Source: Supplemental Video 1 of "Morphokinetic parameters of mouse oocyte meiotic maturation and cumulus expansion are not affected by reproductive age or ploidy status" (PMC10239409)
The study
The authors mature mouse oocytes in vitro in a closed time-lapse incubator (EmbryoScope+) and ask whether the mother's reproductive age or the egg's chromosome number is related to the form and timing of maturation.

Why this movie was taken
It shows examples of meiotic maturation in denuded oocytes (cumulus cells removed mechanically) from hormone-stimulated CD1 females. Left: oocyte from a young mouse (6–12 weeks), well 7. Right: oocyte from an old mouse (13–15 months), well 13. Both were held in prophase I with milrinone, then placed in milrinone-free medium to start maturation; time zero is placement in the incubator. Transmitted light (low-intensity red LED), no fluorescent marker. Images were taken every 10 min at 11 focal planes for 16 h. Each panel has its own clock, from 0.1 h to 15.8 h (left) and 16.0 h (right). No scale bar; each microwell is about 250 µm across.

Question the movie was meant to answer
What visible changes does each oocyte go through during maturation, when do they happen, and do the young and old oocytes differ?

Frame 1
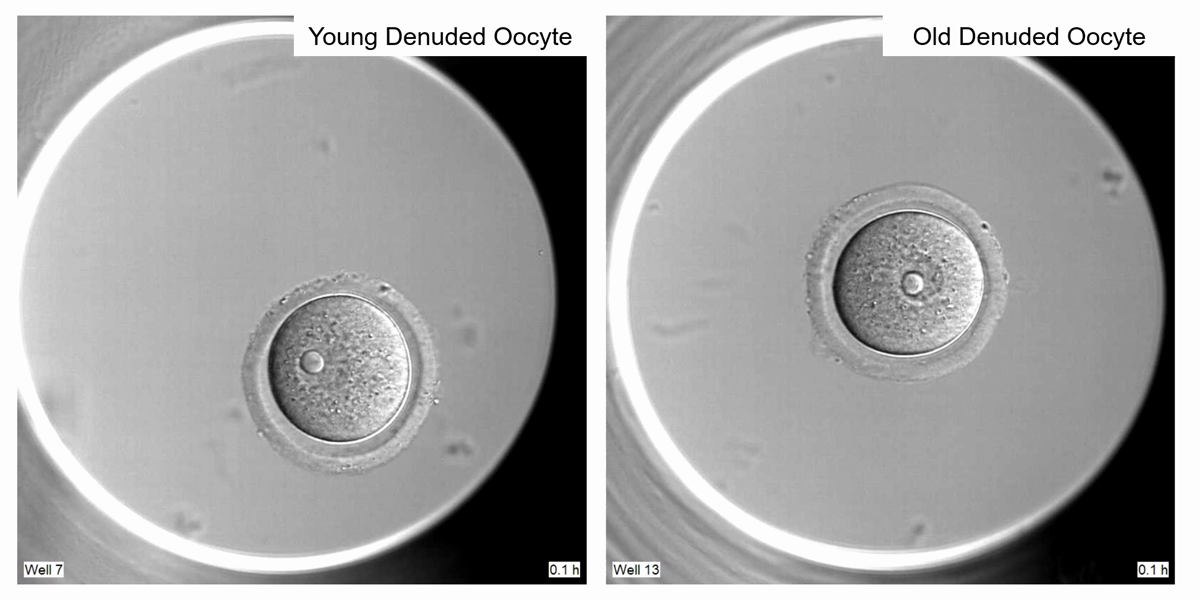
Both oocytes are still in prophase I, each with an intact nucleus (the germinal vesicle, GV). The nucleolus stands out as a smooth, refractile sphere in the granular cytoplasm, and in the old oocyte a faint nuclear outline surrounds it. The young oocyte's nucleolus lies nearer the cortex and the old one's nearer the center, so the GVs probably differ in position, though one focal plane cannot settle this. Each cell is round, sits inside its glycoprotein coat, the zona pellucida, and has no polar body.

From other work, high cAMP keeps PKA active, and PKA holds CDK1–cyclin B off. Milrinone maintains that state by blocking the phosphodiesterase PDE3A. With the drug gone, PDE3A should lower cAMP and CDK1 should switch on, dismantling the nuclear envelope. A spindle then forms and moves to the cortex, homologous chromosomes separate, and one set leaves in a small first polar body before the egg arrests at metaphase II.

Maternal age weakens chromosome cohesion and raises segregation errors. The experiment asks whether age also alters the visible form or timing of these steps. At 0.1 h both cells look healthy and similar, so neither shows an obvious age-related defect at the start. Without a chromosome label, ploidy cannot be read here.

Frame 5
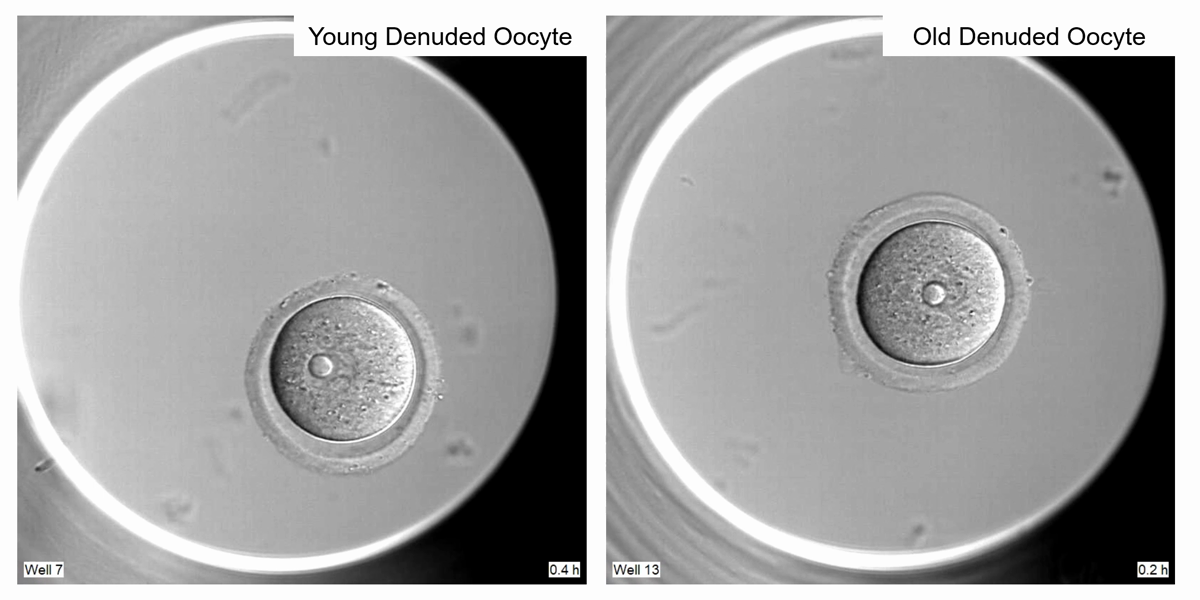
Both oocytes are still in prophase I: each keeps a single, sharply rounded nucleolus, and CDK1 has evidently not yet reached the level that dismantles the GV. That fits the short time since milrinone was removed, because cAMP must fall, PKA activity decline and CDK1–cyclin B become activated before the envelope breaks down. These steps are known from other work and are invisible here.

The young oocyte's nucleolus sits slightly closer to the cell center than before (about a quarter of its earlier distance is gone), but it remains off-center. The GV may be moving inward. In other mouse oocytes, a gradient of actin-positive vesicle activity pushes the nucleus toward the center [PMC7054987], though a small tilt or focus change would look the same. The old oocyte and its zona shift together by roughly 10 µm, so this is drift in the well, and its nucleolus stays central. Its GV outline is harder to trace, but with the nucleolus intact that is not evidence of breakdown. No age difference in timing has appeared yet.

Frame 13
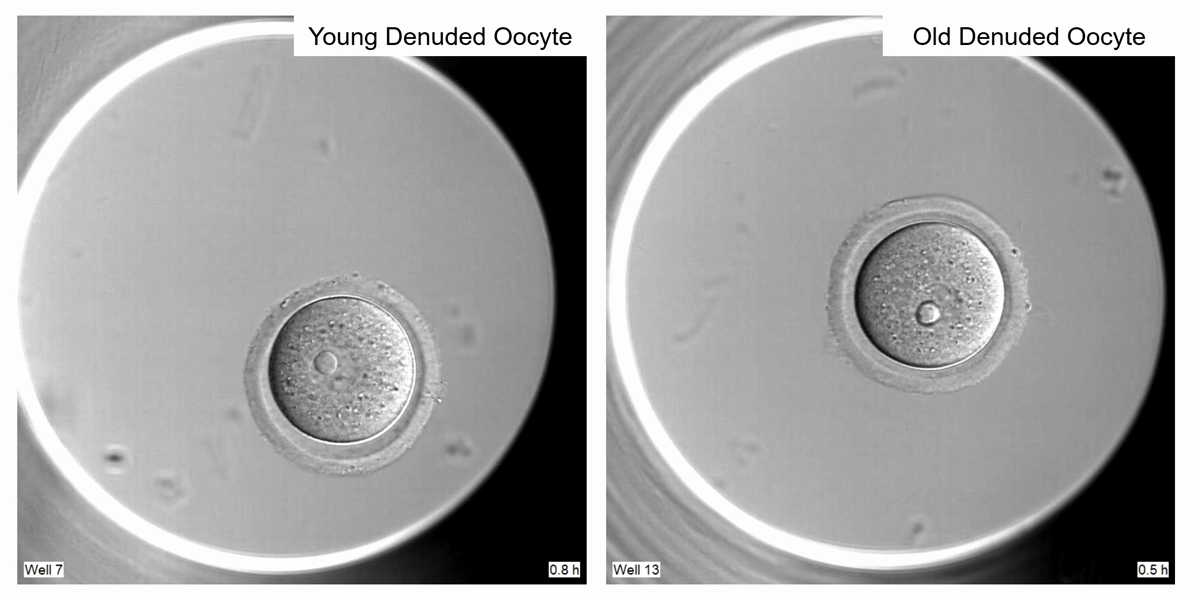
Both oocytes remain in prophase I, with a single round nucleolus and no clear germinal vesicle breakdown, so CDK1 activity is probably still below the level needed to dismantle the envelope. In the young oocyte the nucleolus shifts slightly inward again and its rim becomes progressively less refractile. That could be early nucleolar disassembly, which in mouse oocytes accompanies rising CDK1 activity, but a nucleolus moving out of focus would look similar.

In the old oocyte the nucleolus leaves the cell center, ending at the edge of a faint round outline that is probably the GV. The nucleolus may have moved within the nucleus, or the GV may have turned. However, particles on the zona turn as well, so the whole oocyte may have rolled, exposing a nucleolus that was always eccentric. This weakens the earlier reading that its nucleolus, and by implication its GV, is central.

The clocks differ (0.8 h versus 0.5 h), so the young cell's fainter nucleolus is not evidence of an age difference.

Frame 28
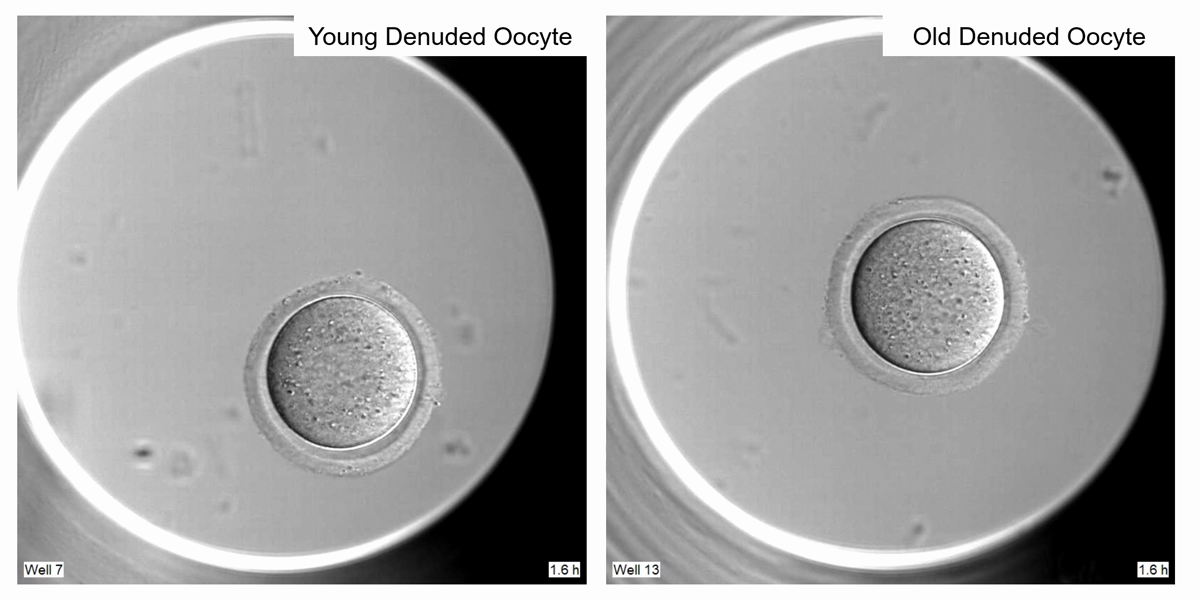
Both oocytes have left prophase I arrest: germinal vesicle breakdown (GVBD) has happened. In the young oocyte the nucleolus is present at 0.8 h and gone by 1.0 h. In the old one it is sharp at 0.5 h and gone by 0.7 h, leaving at most an irregular bright patch near its former site. Neither nucleolus returns through 1.6 h, so this is unlikely to be a focus change, and it makes early disassembly a better explanation for the young nucleolus's earlier fading.

CDK1–cyclin B has therefore probably crossed its threshold, phosphorylating lamins and nuclear pores so that nuclear contents mix with cytoplasm. Granular cytoplasm now fills the former GV site in the old cell, while the young one keeps a finer-textured center. Condensed chromosomes and early microtubule assembly are expected there but cannot be seen.

The old oocyte enters 0.1–0.5 h earlier by its own clock, but one cell per age shows no age effect. Related mouse work with the same incubator gives about 0.9 h for young denuded oocytes [PMC11099657]. Both cells also widen by about 4% within a zona of unchanged size. That argues against a simple change of focus and suggests mild swelling.

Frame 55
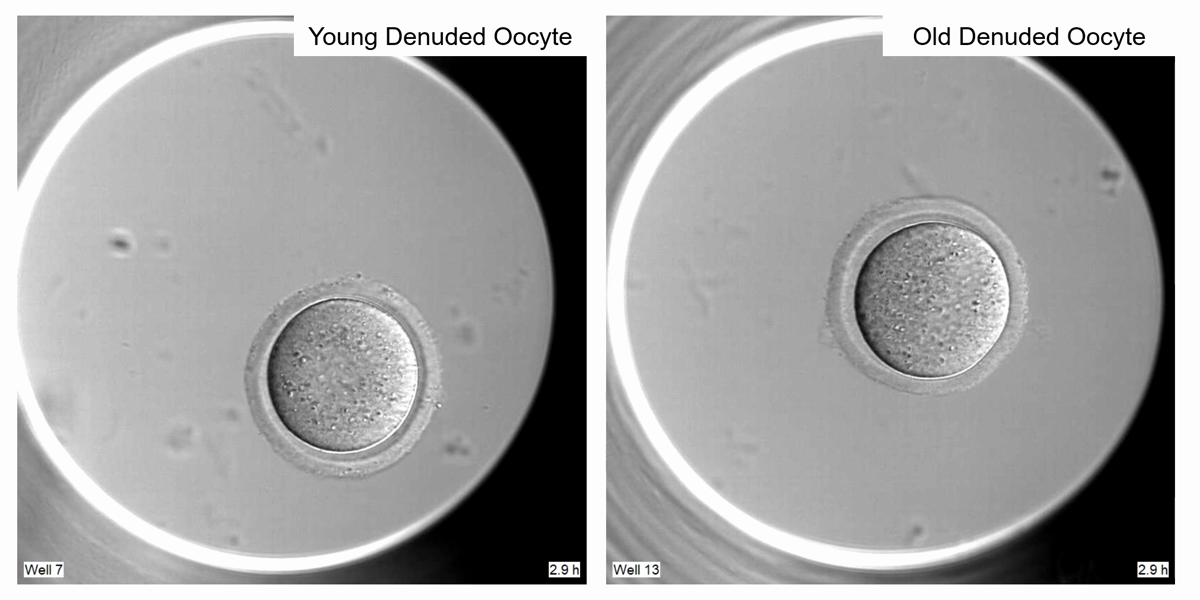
Both oocytes are probably in early prometaphase I, a stage with little outward meiotic change. No nucleus or nucleolus re-forms in either cell, which strengthens the reading of GVBD, and neither has a polar body or cortical bulge by 2.9 h. The widening that began around GVBD slows and levels off by about 2.5 h, leaving both cells about 5% wider than at the start. In other work, mouse oocytes lose their tight attachment to the zona and begin to control their own volume after ovulation is triggered [PMC5429605]. A volume adjustment is therefore plausible, although transfer to new medium could also cause it.

The young oocyte keeps a finer-textured center with coarse granules mostly around it. An assembling spindle could exclude the larger vesicles there, but this may also be left over from the former GV. In the old oocyte the granules rearrange without settling into a clear central zone, though a deeper spindle or a different viewing angle could hide one.

In other mouse oocytes, microtubule-organizing centers gather around the condensed chromosomes at this stage, and a bipolar spindle takes hours to form, so the quiet is expected.

The old oocyte also shifts by 2–3 µm within its zona between about 1.8 and 2.7 h, probably passively. The two cells remain in step.

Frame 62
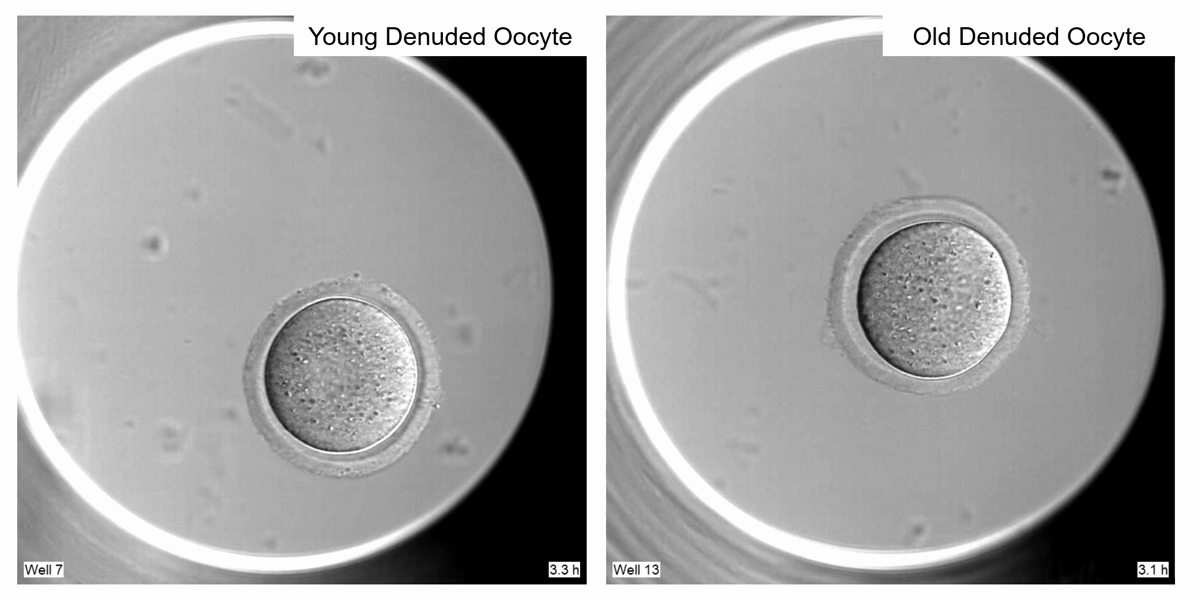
Neither oocyte visibly advances: both remain round, with no nucleus, cortical bulge or polar body, consistent with continuing prometaphase I. Vesicles and other granules change their arrangement between 10-min images in both cells, so the cytoplasm is probably still being stirred, though small focus shifts would also swap granules in and out of view. The young oocyte keeps its finer-textured center, and the old one still shows no settled clear zone, so spindle position cannot be judged in either.

From other mouse oocytes, CDK1 activity keeps climbing for hours after GVBD while microtubules sort into a bipolar spindle. Meanwhile the spindle checkpoint restrains the anaphase-promoting complex, protecting cyclin B and securin until kinetochores attach. A long quiet phase is therefore expected and says nothing about whether chromosome attachments are correct.

The clocks differ slightly (3.3 h versus 3.1 h), and no age difference is evident.

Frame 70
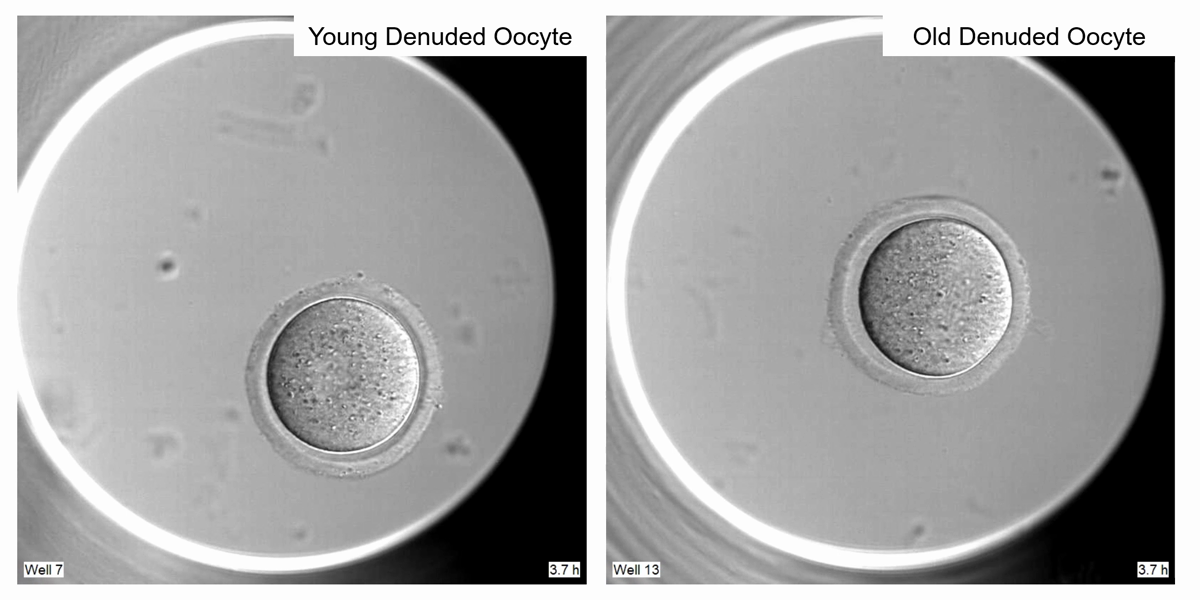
Neither oocyte shows a new meiotic step by 3.7 h. Both stay round, with no nucleus, cortical bulge or polar body, consistent with continuing prometaphase I. Coarse granules keep changing places between images, so the cytoplasm is probably still being stirred, although small focus changes contribute.

The young oocyte's finer-textured region persists, now perhaps slightly off-center. This is no evidence of spindle migration: the shift is small, the region's edges are vague, and it has not been shown to contain the spindle. The old oocyte still lacks a stable clear zone, which may reflect spindle depth or viewing angle as easily as biology.

In other mouse oocytes, the meiosis I spindle is usually still organizing near its starting position at this stage and moves to the cortex hours later, driven by actin. With both clocks now at 3.7 h, the two cells match in every visible stage marker, so no age difference in timing is apparent.

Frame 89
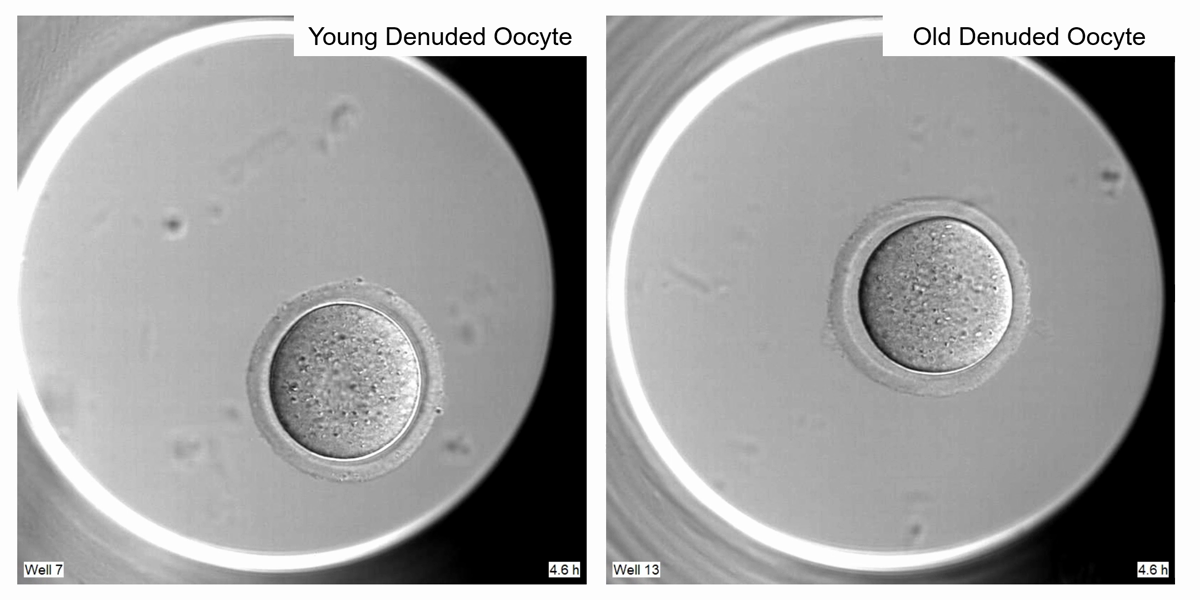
Neither oocyte reaches a new meiotic landmark by 4.6 h. Both stay round, with no re-formed nucleus, cortical bulge or polar body, consistent with continuing prometaphase I while the spindle presumably organizes out of sight.

The cytoplasm does change. The young oocyte's finer-textured center fills with granules and becomes patchier, until its texture is close to that of the surrounding cytoplasm. Vesicles may be mixing into the former nuclear region, or a structure that had excluded them may be moving or dispersing. The patchier center weakens the idea that this region marks a spindle still excluding large vesicles.

In the old oocyte, the granule field turns slowly and steadily inside a zona that does not turn, by about 20° between 3.9 and 4.6 h and slightly faster in the interior than near the cortex. That difference suggests circulating cytoplasm, although turning of the whole cell could contribute. Actin drives streaming in other mouse oocytes, but its role here is a guess.

The young oocyte shifts slightly together with its zona, so this is drift in the well and says nothing about spindle migration. The two ages still match in every visible stage marker.

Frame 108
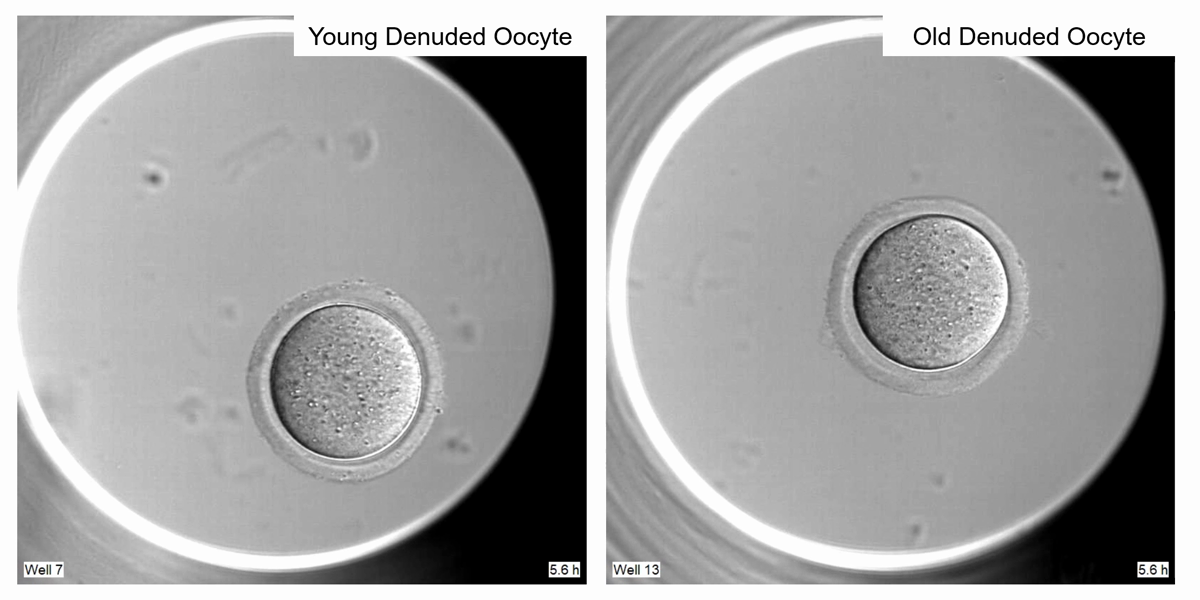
Neither oocyte reaches a new visible stage by 5.6 h. Both stay round, with no re-formed nucleus, cortical bulge or polar body, so both are probably still in prometaphase I or approaching metaphase I, with homologous chromosomes still joined.

The young oocyte's dark, coarse granules give way to smaller, more evenly spread ones, and its finer-textured center is no longer distinct. The coarsening did not last, so a focus change may explain it better than progressive organelle clustering. The center itself filled in gradually from about 3 h, however, which fits slow mixing of vesicles into it better than one focus jump. It could also mean that a spindle left that region, but no direction of movement is visible, so it is not a usable spindle marker.

The old oocyte's granule field keeps turning the same way until about 5.2 h and then stops, with no lasting clear zone. Its cytoplasmic circulation, or turning within the zona, is therefore a temporary bout. The old oocyte also shifts by 2–3 µm within its stationary zona, again probably passively. In other mouse oocytes, actin carries the spindle toward the cortex around these hours, but neither motion is evidence of that here. The two ages remain in step.

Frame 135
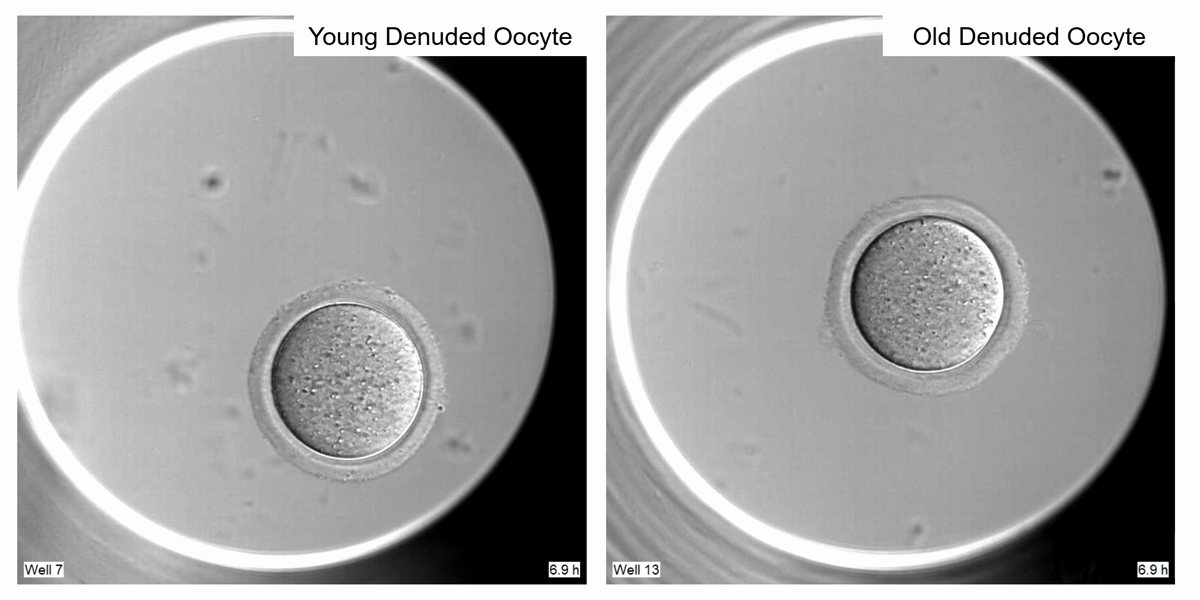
Neither oocyte has reached anaphase I by 6.9 h. Both remain round, with no cortical bulge, cleavage furrow or polar body, so homologous chromosomes are presumably still held together by cohesin. About 6 h have passed since GVBD. In other mouse oocytes the spindle is by then usually bipolar, with chromosomes aligning, and it may be starting its actin-driven move to the cortex. No granule-free zone or flattened patch of cortex marks such a spindle here, so this movie cannot show whether migration has begun.

Vesicles and other granules stay scattered and keep rearranging in both cells, with no lasting direction or clustering, consistent with continued stirring plus small focus changes. The old oocyte again shifts slightly within its zona without changing shape, probably passively.

The lack of division fits a spindle checkpoint that is still restraining the anaphase-promoting complex, though its activity is invisible here. Neither age is ahead so far.

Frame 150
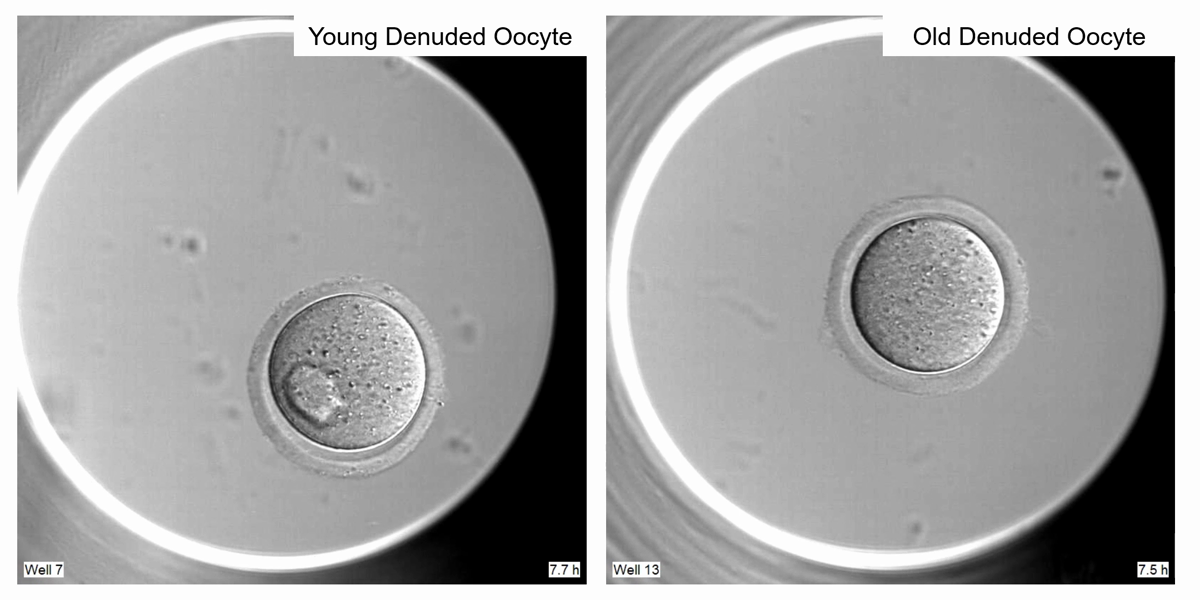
The young oocyte has probably entered anaphase I and is extruding its first polar body, while the old one has not visibly divided. The young cell is unchanged at 7.3 h. By 7.5 h an irregular, refractile streak crosses part of it and the cell has shifted within the zona, and by 7.7 h a rounded body with a sharp, rough border overlaps the cytoplasm. This is probably a polar body seen face-on, on the side toward or away from the objective. A re-formed nucleus is unlikely, because mouse oocytes normally skip interphase between divisions. Whether the polar body has fully pinched off is unclear.

From other work, checkpoint silencing lets the anaphase-promoting complex destroy securin and cyclin B. Separase then cuts arm cohesin, and an actomyosin ring pinches off the cortex over the spindle. The spindle had thus presumably reached that face unseen.

At the shared 7.5 h, the old oocyte remains round and granular. The young cell leads, but one pair cannot establish an age effect.

